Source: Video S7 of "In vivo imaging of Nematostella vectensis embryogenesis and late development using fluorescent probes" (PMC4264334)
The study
The authors inject mRNA encoding fluorescent probes into unfertilized eggs of the sea anemone Nematostella vectensis, a cnidarian, and image the living embryos and later stages by confocal microscopy, to test how useful the probes are as structural markers.

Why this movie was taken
It belongs to the part that asks which structures can be seen in live polyps with an F-actin probe. It shows one juvenile polyp (the main text also calls this stage adult), alive and free to change shape; the polyp stage has tentacles and a muscular body wall, and moves by cilia and by peristalsis. The animal was injected as an egg with Lifeact-mTurquoise2 mRNA; no other treatment is mentioned. Cyan is Lifeact-mTurquoise2, a short peptide that binds filamentous actin, fused to a cyan fluorescent protein; unbound probe can also give diffuse signal. Single panel, 17 frames. Frame interval, scale, exact age, and whether each frame is one optical section or a projection are not stated.

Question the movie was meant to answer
Where is the F-actin probe signal in a living polyp, and does its distribution change as the animal moves?

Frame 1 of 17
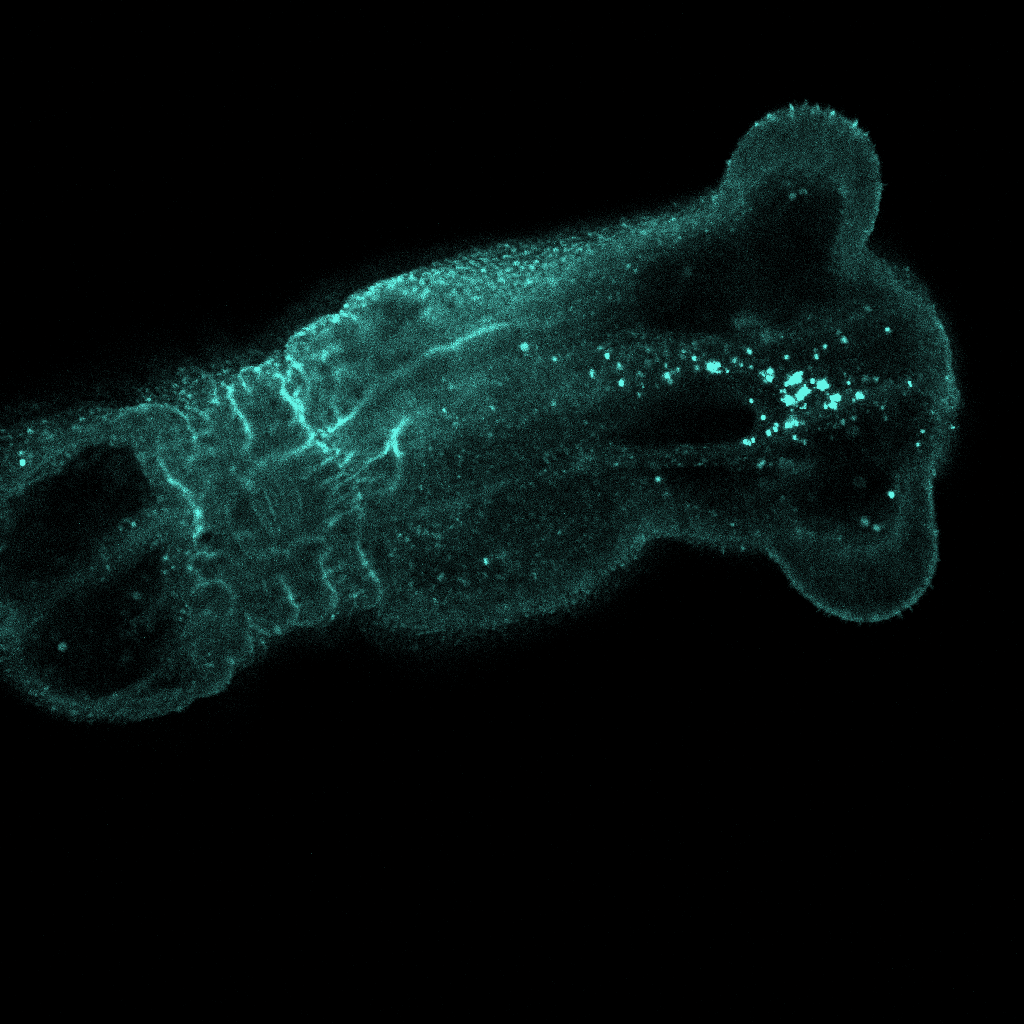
The polyp is a two-layered, water-filled tube: an outer ectoderm and an inner gastrodermis, separated by mesoglea, surround the gut cavity. In Nematostella, all column muscle is gastrodermal: ring fibres narrow the column, while parietal and retractor muscles in the eight mesenteries shorten it (PMC4088927). The enclosed fluid transmits the force as a hydrostatic skeleton. Lifeact-mTurquoise2 binds F-actin, so it can mark both contractile fibres and actin-rich cell cortex; the test is whether that pattern changes as the animal deforms.

Here the polyp appears partly contracted. Two tentacles at the oral end are short and blunt, and the mid-column is narrowed and pleated, with strong probe signal along the transverse folds and fine parallel strands between them, probably muscle fibres. Brighter folds need not mean new actin, since buckling stacks tissue and turns membranes edge-on. The bright line running toward the mouth joins the transverse folds and the lines beside it fork, so it is more likely a lengthwise crease than a mesentery; mesenteries and pharynx are probably the fainter strands bordering the dark spaces near the mouth. Aboral to the folds, the wall surrounds a dark, open gut cavity. Ectodermal cells carry dense apical puncta on the column, and tiny spikes stud the tentacle surface, perhaps the actin-filled stereovilli of hair cells, which phalloidin marks on polyp tentacles (PMC8846589), or those of cnidocytes. The brightest granules, inside the oral region, look unlike filaments and may be probe aggregates or autofluorescent material.

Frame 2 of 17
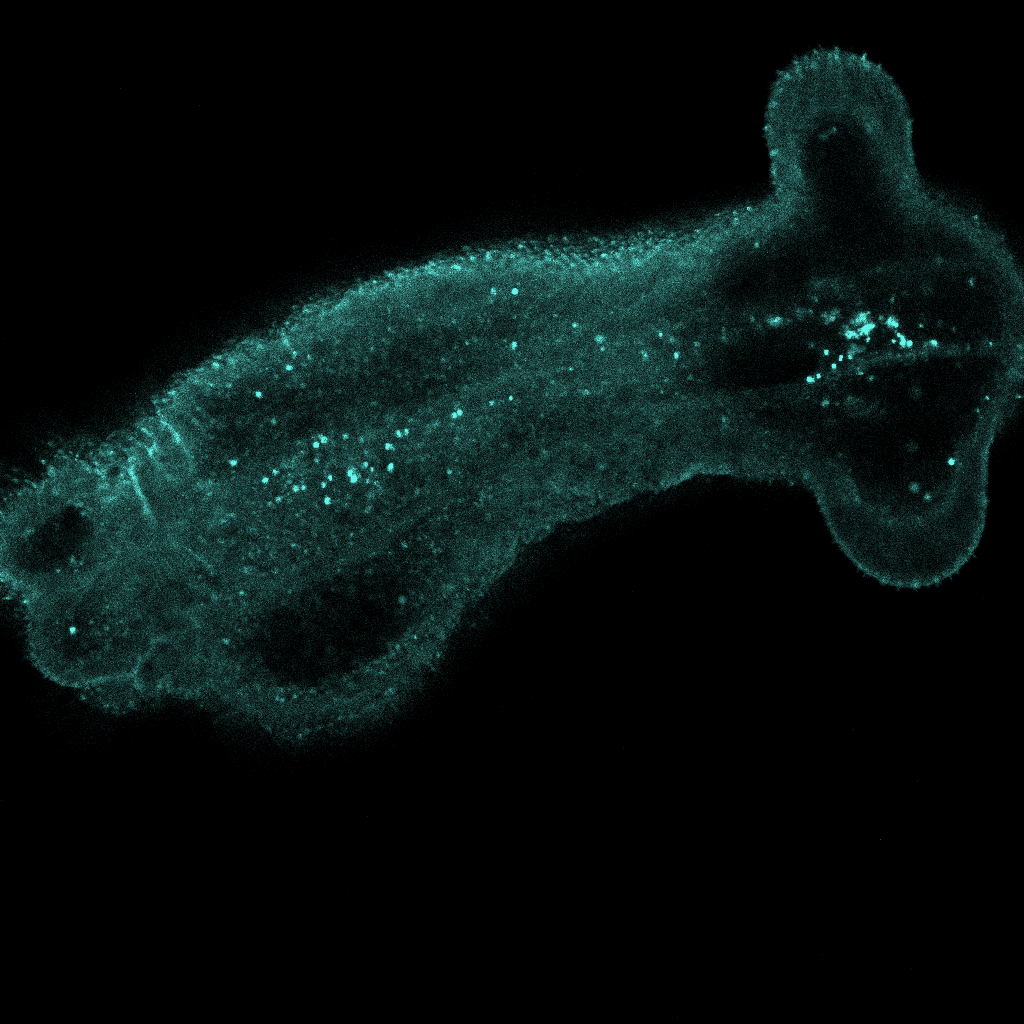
The polyp has relaxed its mid-column constriction and extended, and the narrowed zone now lies farther from the mouth. The column between the tentacles and the remaining folds is longer, smooth and gently arched, while a few short transverse folds and an indentation persist near the aboral end of the visible body. This fits a peristaltic contraction travelling aborally, with ring muscle relaxing behind it and gut fluid refilling the reopened segment, but two frames cannot separate a moving wave from simple stretching of the column.

The strong Lifeact lines largely disappear where the wall has flattened, which supports the idea that much of their brightness came from folding, although muscle relaxation or a shifted focal plane could contribute. One tentacle is longer and slightly narrower, perhaps from fluid pushed into it; the other barely changed. The bright granule cluster keeps its place behind the mouth, so it is probably held in tissue such as the pharynx. Granules newly visible in mid-column may have moved or entered focus.

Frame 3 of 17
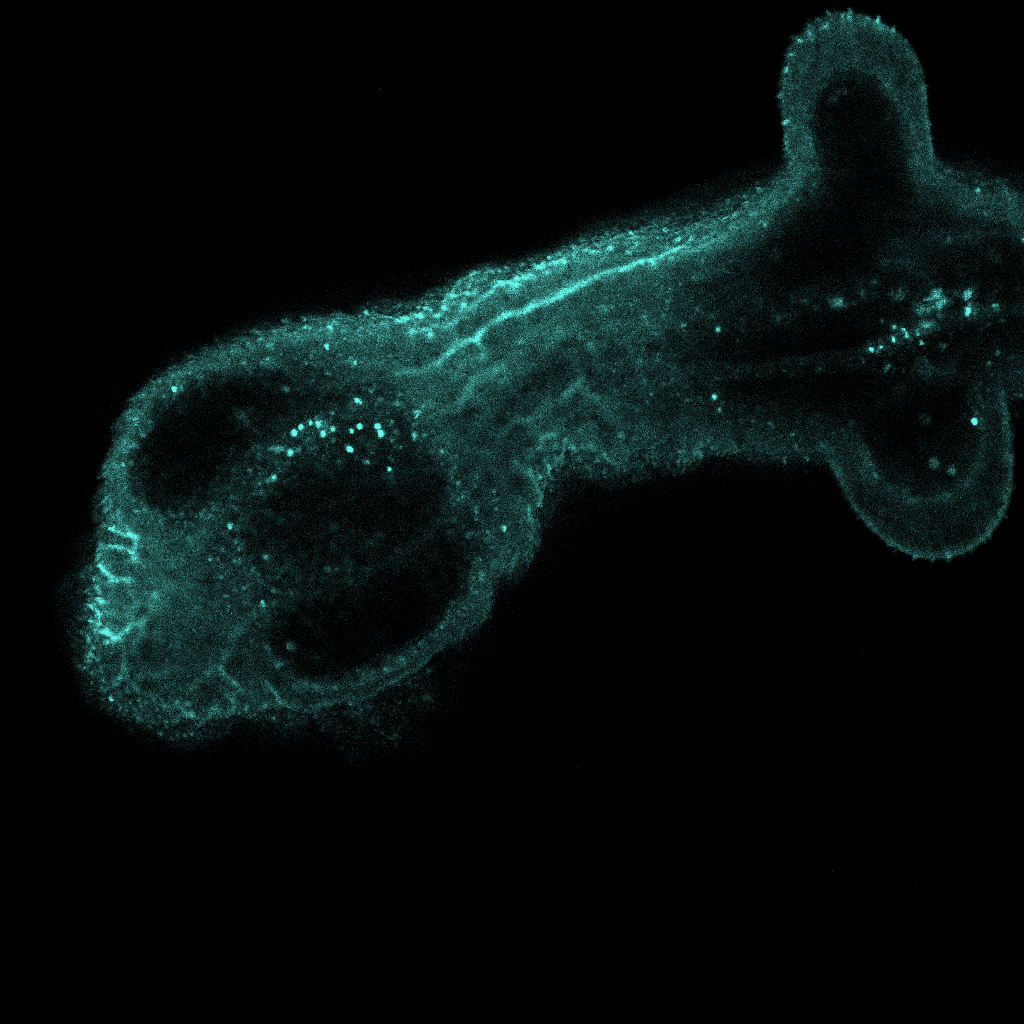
The polyp has narrowed its middle column and swollen its aboral part, probably as ring muscle squeezes gut fluid away from the mouth. The aboral wall now curves thinly around large open cavities. The aboral end, previously out of view, has drawn in, so longitudinal muscle is probably shortening this region too. The constriction no longer lies aborally as in frame 2: either a second wave follows the first, or fluid is being shunted back and forth, so one wave travelling aborally does not explain everything.

Lifeact signal reappears as lines in two orientations. Long lines follow the axis of the narrowed column, while short, hooked lines indent the aboral tip. Lengthwise pleats are expected where circumference shrinks, and tucks where the end retracts, which favours folding over new actin, though longitudinal fibres may contribute. The mid-column granules now line a strand between two cavities, probably a mesentery. Both tentacles keep nearly the same shape, so the deformation is regional.

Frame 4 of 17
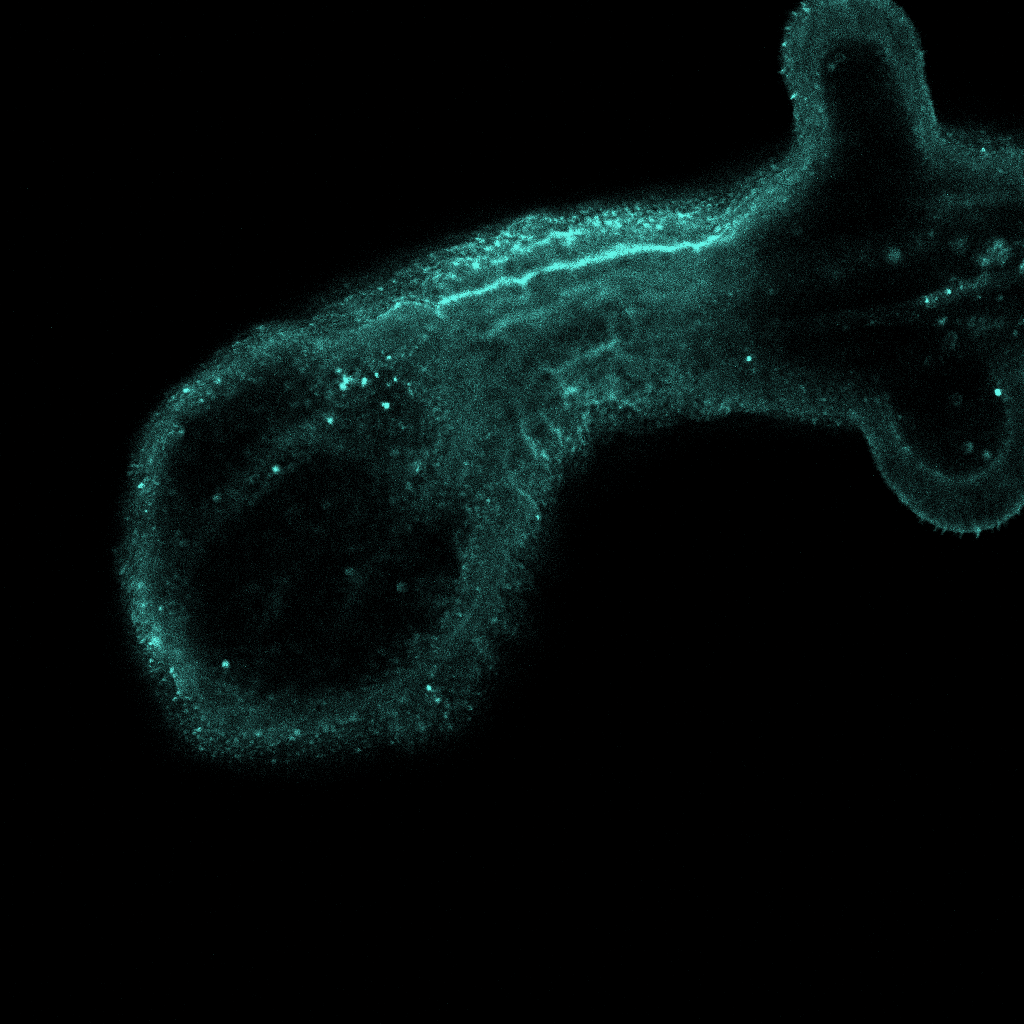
The polyp keeps its middle column squeezed while its aboral end rounds into a bulb, probably because sustained ring-muscle tension holds gut fluid there. The tip has not been pushed outward: the distance from tentacle base to tip is about 4-5% shorter, so longitudinal muscle probably still shortens the body while fluid pressure rounds the slackened end. The two aboral cavities now look like one broad space, and the strand between them, probably a mesentery, is fainter. Since the granules along it are fewer and bunched toward the column, the mesentery may have been displaced or left the focal plane.

The hooked Lifeact lines at the aboral tip have gone as that wall smoothed, again favouring tucks in the tissue over lasting actin structures, although a focus shift could also hide them. In the still-narrow column, one long line along the wall has become more continuous, slightly wavy and set with short side spurs. That fits the base of a lengthwise pleat better than a straight muscle band, though muscle may add signal; its brightness alone does not show actin assembly. The tentacles barely changed shape, so the response remains regional.

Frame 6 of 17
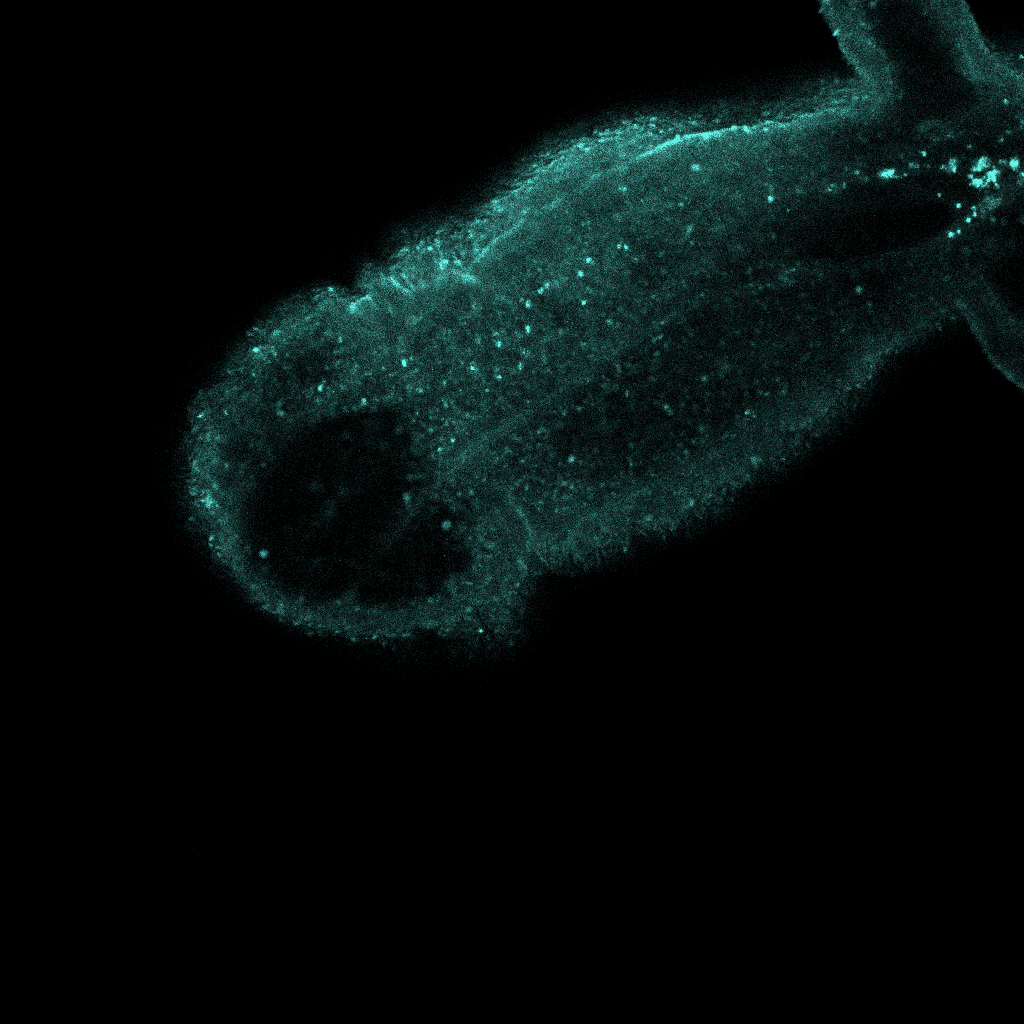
The polyp has relaxed its middle column and now squeezes a ring farther toward the aboral end, as expected if ring muscle lets go orally while contracting aborally. The column widened progressively while the notch sharpened at the bulb's neck and then moved aborally. The bulb's visible cavity stayed large at first, then fell to about half its area as the column filled out, so gut fluid probably passed back through the still-open neck. This supports a second aborally travelling wave, the direction described for peristalsis in Nematostella (PMC6825365), though passive refilling could account for the column's swelling.

The long Lifeact line first kinked at the neck, then broke up and faded where the column bulged most, surviving mainly near the tentacle. At the neck it ran out to the body surface at the bottom of the notch and gave off a short side branch, so it is probably the outer surface folded inward. Longitudinal muscle is less likely, because in the column it lies in the mesenteries (PMC4088927). Short folds remain at the constriction. The granules now scattered through the column, and the brighter cluster behind the mouth, suggest the animal rolled or shifted in focus, so lost line signal does not show actin disassembly.

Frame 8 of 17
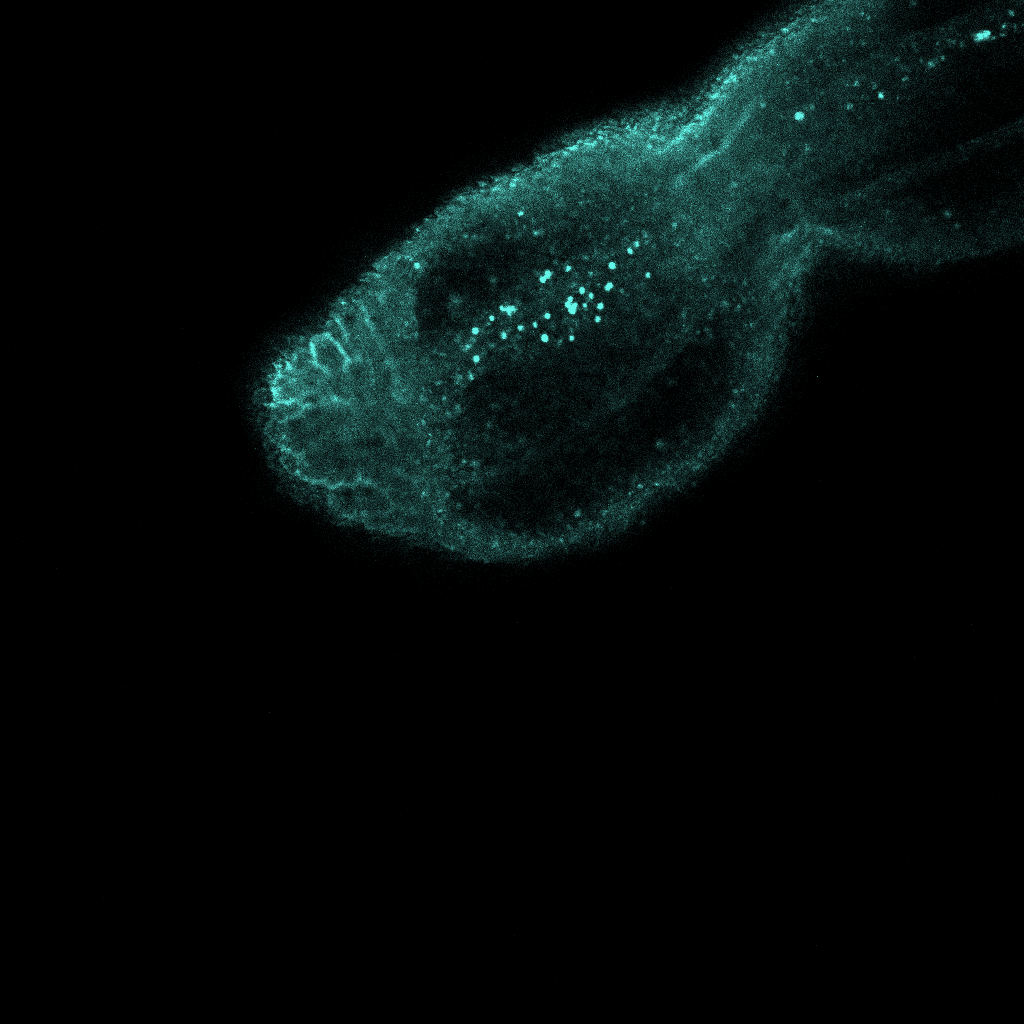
The polyp carried its ring contraction to the aboral end, then began squeezing a new waist in mid-column, so contractions appear to recur. The aboral bulb first collapsed into small crumpled lobes as the column stayed full, supporting the earlier idea that gut fluid was pushed back orally through the neck. The new waist now lies between the oral region and a reswollen aboral column, whose wide cavities probably hold fluid trapped or driven there. The tip is now a puckered cone. The tentacles have left view mainly because the whole body shifted: the aboral tip moved the same way as the oral end, and the tip-to-tentacle length had not increased while the tentacle base could still be seen.

Lifeact lines rimmed the collapsing lobes, then formed loops and short radial lines in the puckered tip, while oblique lines returned at the new waist. Signal thus tracks where the wall is compressed, consistent with folds concentrating cortical and muscle actin; contractile fibres may contribute, and new assembly is not shown. The granules now cluster along tissue between the two cavities, probably a mesentery, rather than dispersing through the fluid.

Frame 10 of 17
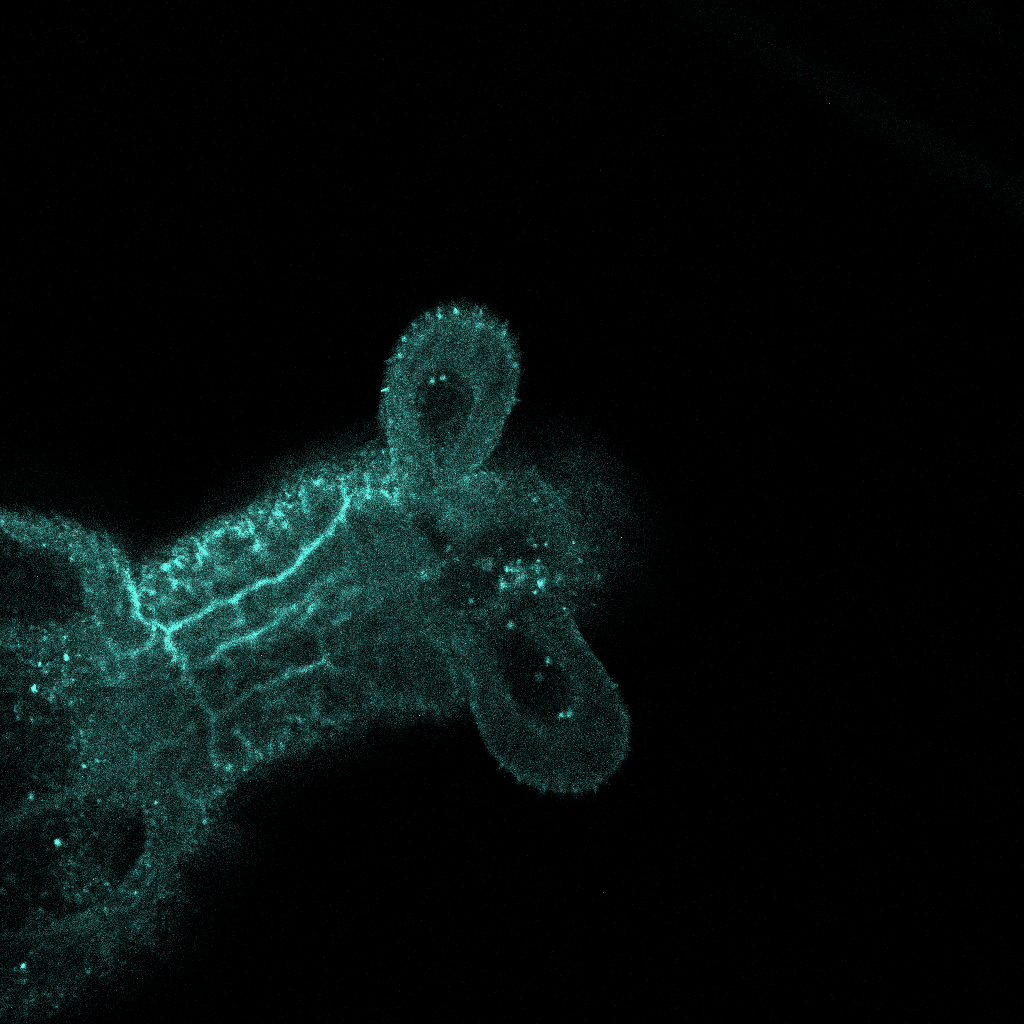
The polyp first refilled its aboral end: the puckered cone opened into a blunt, rounded dome, most radial Lifeact lines vanished and the mid-column waist eased. Gut fluid probably pushed the tip out as its muscle relaxed, again tying those lines to folding.

The next view was recorded with a shifted field and changed detector settings, so an unknown time separates it from the dome. The oral end is back in view, and the column behind the tentacles is strongly narrowed, meeting the wide, fluid-filled part at a sharp crease. Ring muscle there is probably squeezing fluid aborally, but whether this follows directly from the previous contraction cannot be told. Strong Lifeact lines run lengthwise through the narrow segment, joined by short cross-branches, and meet the crease, where the signal runs out to the body surface. Such a branching pattern continuous with the surface is best read as the wall folded inward, lengthwise and across; muscle may add signal, and new actin assembly is not shown.

The tentacles are still blunt with open lumens and spiky surfaces, so they had been displaced from view and probably not lost by retraction.

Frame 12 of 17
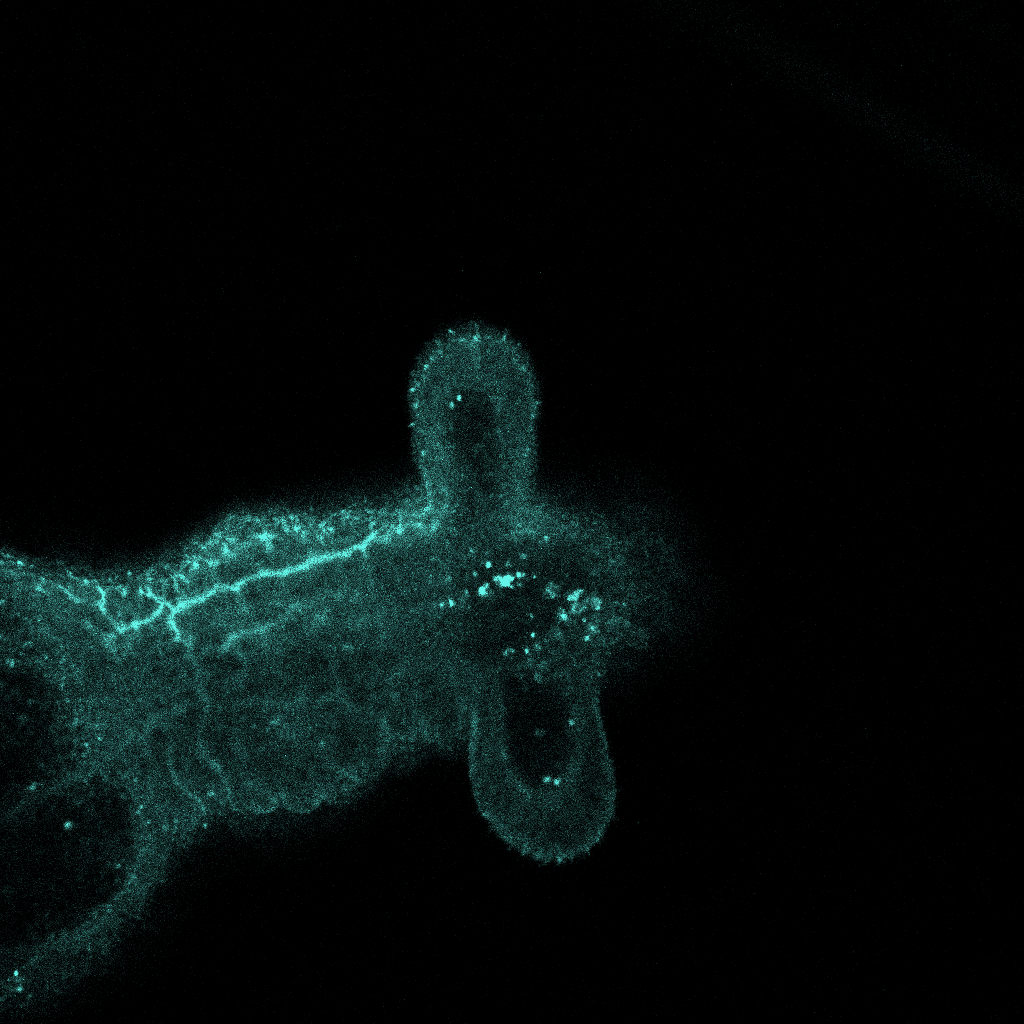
The polyp is relaxing its oral column while the squeezed zone spreads aborally, which again fits ring contraction passing toward the aboral end. The sharp crease became paired folds: the original stayed at nearly the same distance from the tentacles, and a new one formed farther from the mouth. The segment behind the tentacles then bulged, mostly on one side, and the notch became broader and shallower. Gut fluid probably re-enters this segment as its ring muscle lets go. One tentacle is longer with a more elongated lumen, perhaps from the same pressure, though tilt could contribute.

On the bulging side, the lengthwise Lifeact lines and their cross-branches fade, as expected if pleats flatten, although a focus shift could also dim them. The strongest line, on the opposite side, persists and straightens. That side swelled less and the line still joins the folds of the notch, so it is probably a pleat that has not yet opened; a standing muscle band is possible, but column longitudinal muscle lies in the mesenteries (PMC4088927).

The granules now edge a dark space behind the mouth, consistent with their sitting in the pharynx wall.

